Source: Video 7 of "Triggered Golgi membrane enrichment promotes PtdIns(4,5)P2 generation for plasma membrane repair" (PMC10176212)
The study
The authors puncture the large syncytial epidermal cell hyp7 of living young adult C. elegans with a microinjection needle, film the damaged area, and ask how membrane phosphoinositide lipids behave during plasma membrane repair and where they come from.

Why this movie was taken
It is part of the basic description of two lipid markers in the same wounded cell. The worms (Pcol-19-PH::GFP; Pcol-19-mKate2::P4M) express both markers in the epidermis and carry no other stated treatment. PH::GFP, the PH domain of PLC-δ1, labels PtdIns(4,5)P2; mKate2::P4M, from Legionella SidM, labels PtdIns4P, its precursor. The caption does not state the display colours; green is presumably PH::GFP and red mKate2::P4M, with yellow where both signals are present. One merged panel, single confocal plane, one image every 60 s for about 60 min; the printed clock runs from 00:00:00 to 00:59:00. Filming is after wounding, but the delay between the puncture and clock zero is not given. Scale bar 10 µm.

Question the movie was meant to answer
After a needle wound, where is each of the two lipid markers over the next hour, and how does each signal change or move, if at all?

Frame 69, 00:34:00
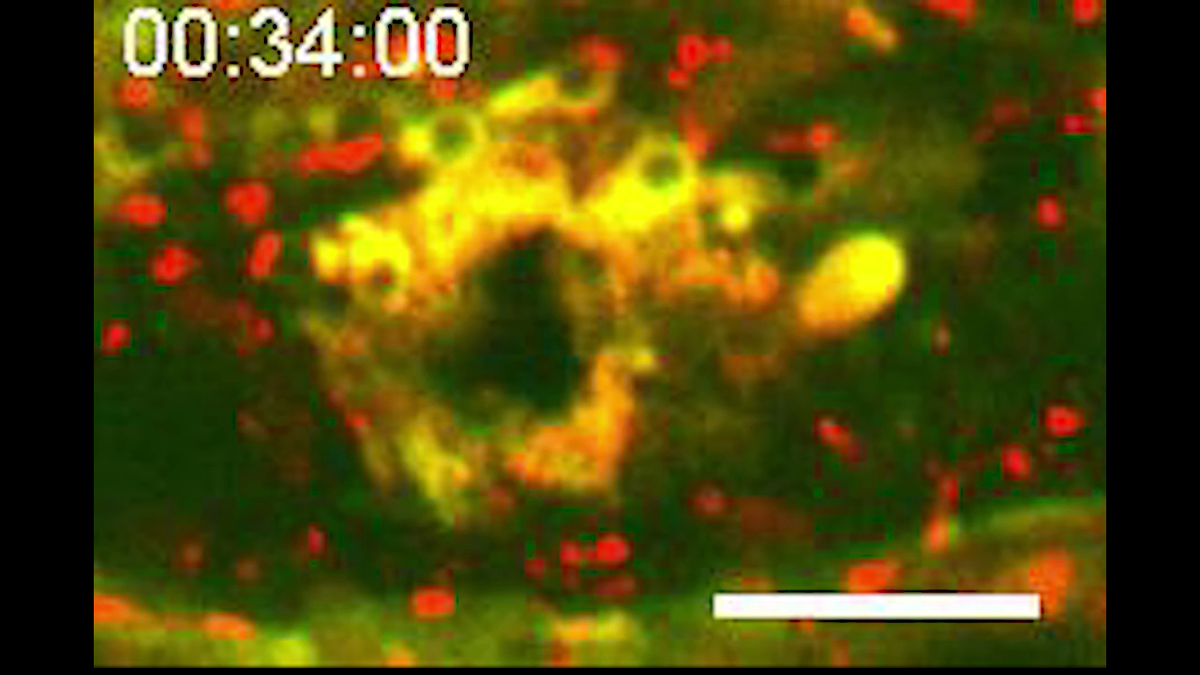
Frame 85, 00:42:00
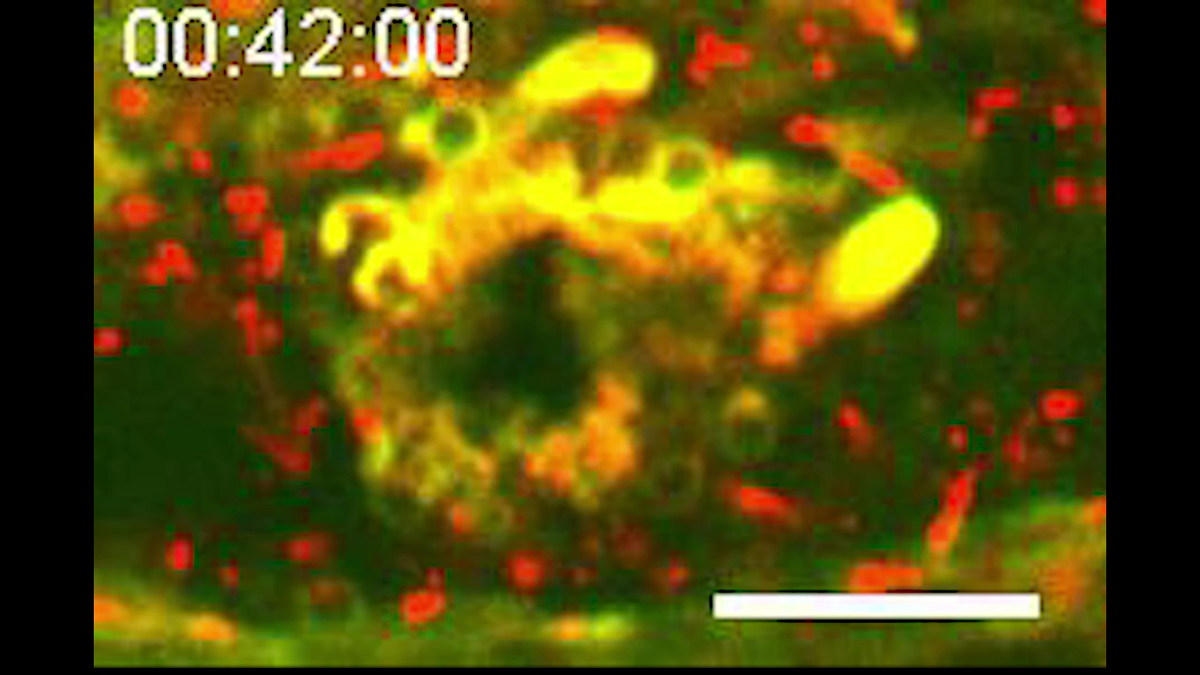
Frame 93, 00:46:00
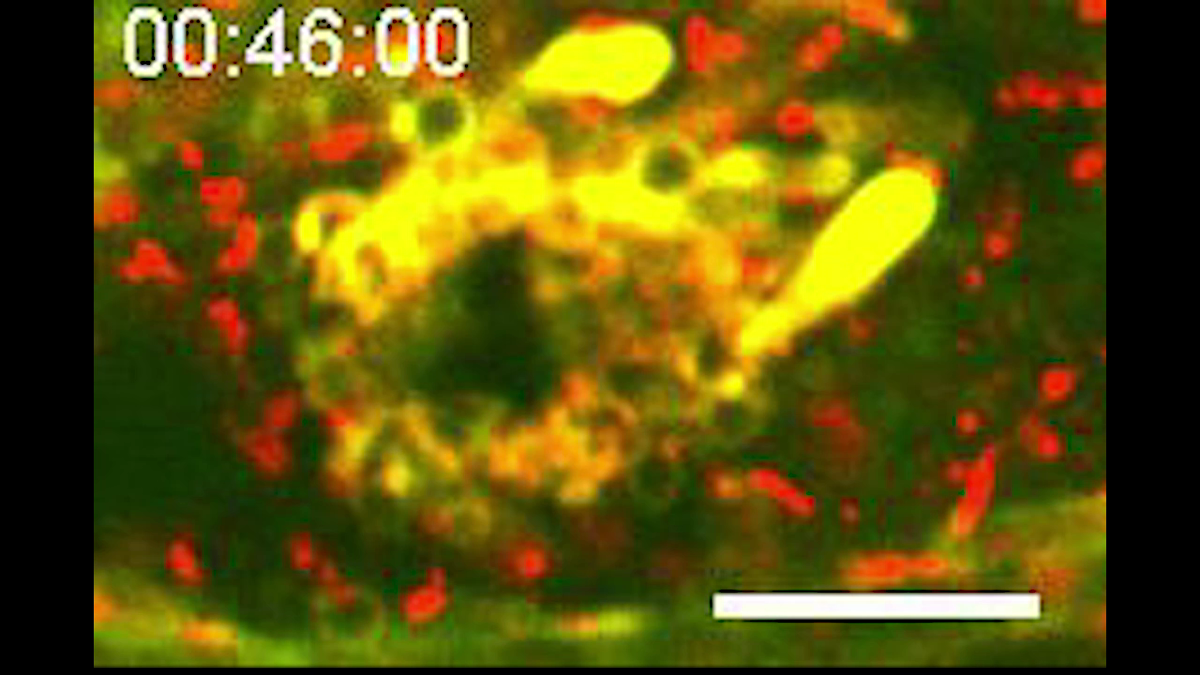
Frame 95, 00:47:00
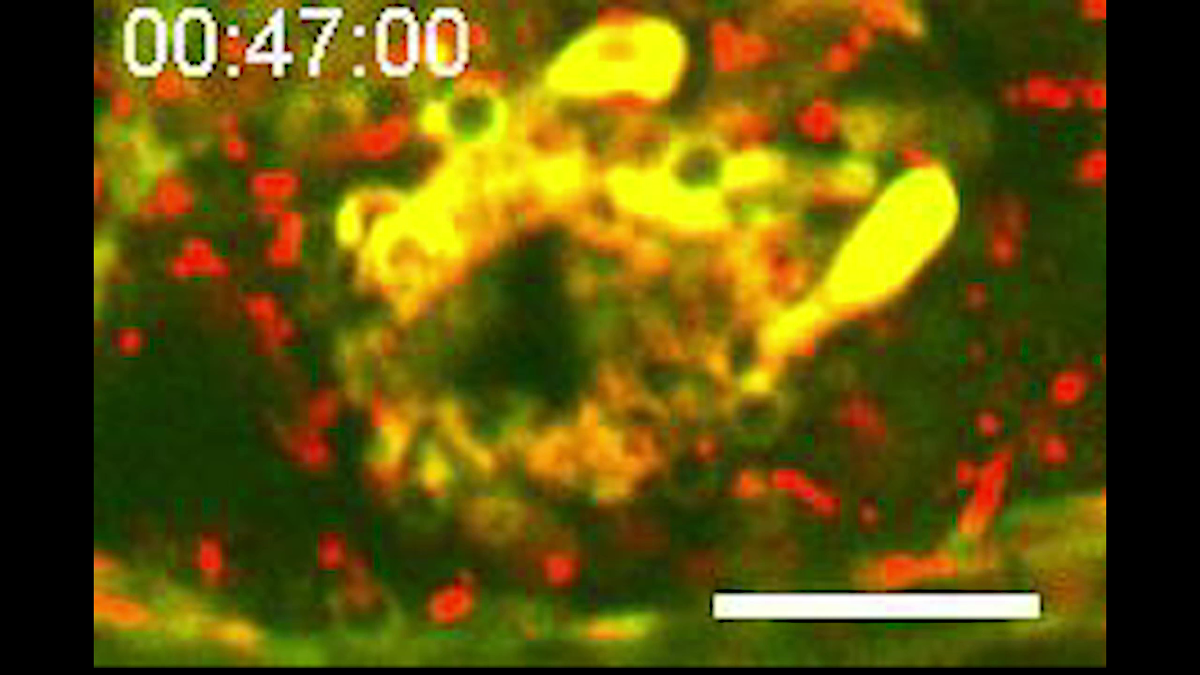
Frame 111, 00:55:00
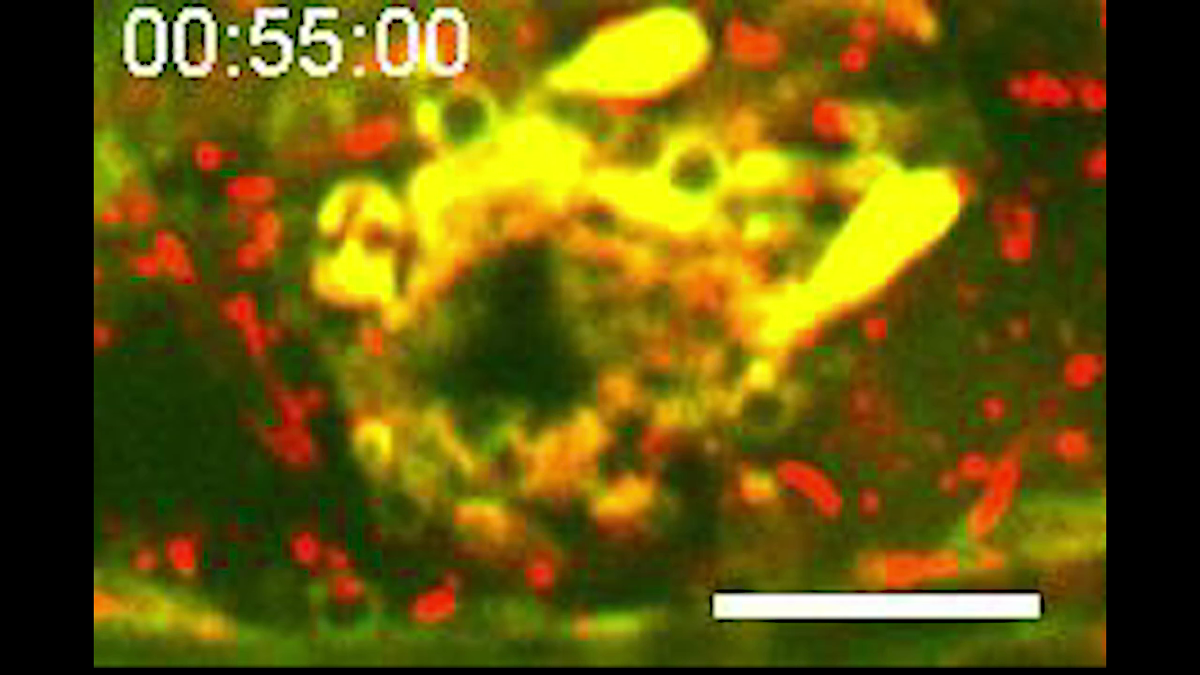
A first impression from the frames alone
A P4M-rich strand gains PH::GFP along its length, so the precursor marker comes first. Seen: at 40-42 min the strand between the flank body and the rim is P4M-leaning. PH::GFP then rises along it over about 43-46 min and stays, and strand and body become one tapered compartment. This is the clearest precursor-first order in the movie. Known: PIP5-kinases make PtdIns(4,5)P2 from PtdIns4P. Inference: the strand may be a site of in-place conversion. Dual-marker membrane flowing in from the body, or a focus change, would look similar, and display saturation hides the final ratio.

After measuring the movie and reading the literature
Precursor lipid marker precedes product on one strand
In a wounded worm skin cell, one strand beside the wound shows the marker for a precursor lipid some minutes before it gains the marker for the product lipid, a single example of an order the authors already report for whole wounds, and the movie cannot show that the lipid was converted on the spot.

The claim that the precursor marker is converted in place cannot be tested in these files: it needs raw channels, z-stacks, faster frames and PPK-1 manipulation. The one available control, a membrane marker that binds no phosphoinositide, came out partly against it.

What is seen is one strand, in one wound of one animal. It joins a club-shaped flank body to the wound rim. Until 42 min it is bright in P4M and weak in PH::GFP; between 42 and 43 min PH::GFP rises along its whole length and stays. At matched, unclipped red, net green/red goes from 0.22 to 0.34 while the rest of the wound stays at 0.36-0.40. So the order is real on this strand, though clipping exaggerates the final yellow. Each minute is stored twice, so only eight images cover the event.

It is not a rule for the movie. Of 219 tiles that newly turn P4M-bright, 75 later gain relative green, 58 lose it and 86 do not change; other registrations give similar balances.

Video 6, same markers, has one clear second case: a body left of the wound with net green/red 0.08-0.15 at 5-17 min and 0.71 at 32 min. But its area doubles during that rise, and a PH-rich spot lies beside it, so membrane could have been added rather than converted.

In Video 3 the red marker is myr::mKate2. Strands there also shift from red-leaning toward yellow, more weakly: 35 of 123 red-leaning tiles rise, against 64 of 109 in Video 7 and 10 of 14 in Video 6. That leans toward a P4M-specific order but compares one animal per movie. Per-pixel lags over whole wounds went the other way, PH slightly earlier, with a method too weak to recover the published order.

For the strand itself, mixing with the body is as good an explanation as conversion: body and strand ratios converge, and one frame a minute would miss a front. A small focus change is also possible, since neighbours brighten at the same minute.

The source paper already states and plots P4M before PH::GFP at the wound (Fig. 1 D and E) and supports conversion by PI4K, SAC1 and PPK-1 experiments. What remains is one strand and one body showing that order at compartment scale. Interest is low; the useful next step is the raw Video 6 body beside the same measurement for myr::mKate2.

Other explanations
1. Mixing: the body and strand join and share dual-marker membrane. For: contiguous with a PH-richer body; body and strand ratios converge; green step slightly larger on the body side. Against: no front seen, both halves change in one interval. A front faster than about 2.5 µm/min (80 px of strand) would be missed. Likelihood 0.4; untested.

2. Focus change. For: neighbours brighten in both channels at 42-43 min; the second step falls at the largest frame changes, 15.6 and 20.8 at frames 93 and 95. Against: ratio of the rest of the wound is flat, far-field sharpness shows no drop, and the state persists. Likelihood 0.2 as main cause.

3. Clipping at constant ratio. For: saturated pixels rise to 4-5%. Against: 1.5-fold ratio rise at unclipped matched red. Likelihood 0.1 as main cause; it exaggerates the final yellow.

4. Probe threshold or competition. Not testable. Likelihood 0.05.

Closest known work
Nearest, opened in passages: PMC10176212, the source. Same cell, markers and order at wound level, with PI4K, SAC1 and PPK-1 perturbations. What is left: the order on one compartment, 1 strand and 1 body.

PMC7043892, opened in passages: GFP::PH-PLC1δ in worm epidermis disappears after laser wounding and reorganises within 15-30 s. Same tissue and PH probe type; no PtdIns4P marker in the passages read.

PMC10161044 and PMC10667805, not opened, abstract openings only: early endosomes as a membrane source for repair in other cells.

Three searches returned no paper following this order in one wound-edge compartment; they are not exhaustive.

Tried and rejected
- Threshold fronts along the strand: depend on gain and clipping.
- Per-pixel half-rise lags, green minus red: median -3.0 min in Video 6 and -3.5 in Video 3, that is, PH slightly EARLIER, against the reading. Values come from display-scaled data with a red background jump in Video 6 and a 5.8 px panel offset in Video 3, and the method does not recover the published order, so it is not decisive either way.
- Tile counts: no general red-first order in Video 7; registration drifts by up to 80 px over the movie, so three versions are given.
- Sharpness as focus test: cannot exclude a local z shift.
- Video 8, PPK-1 with P4M: by eye, no comparable body and strand; lag not measured.
- Video 10, PH::GFP with TGN-38: by eye, part of the rim is PH-green before it turns yellow, so Golgi-marker-first is not universal; not quantified.

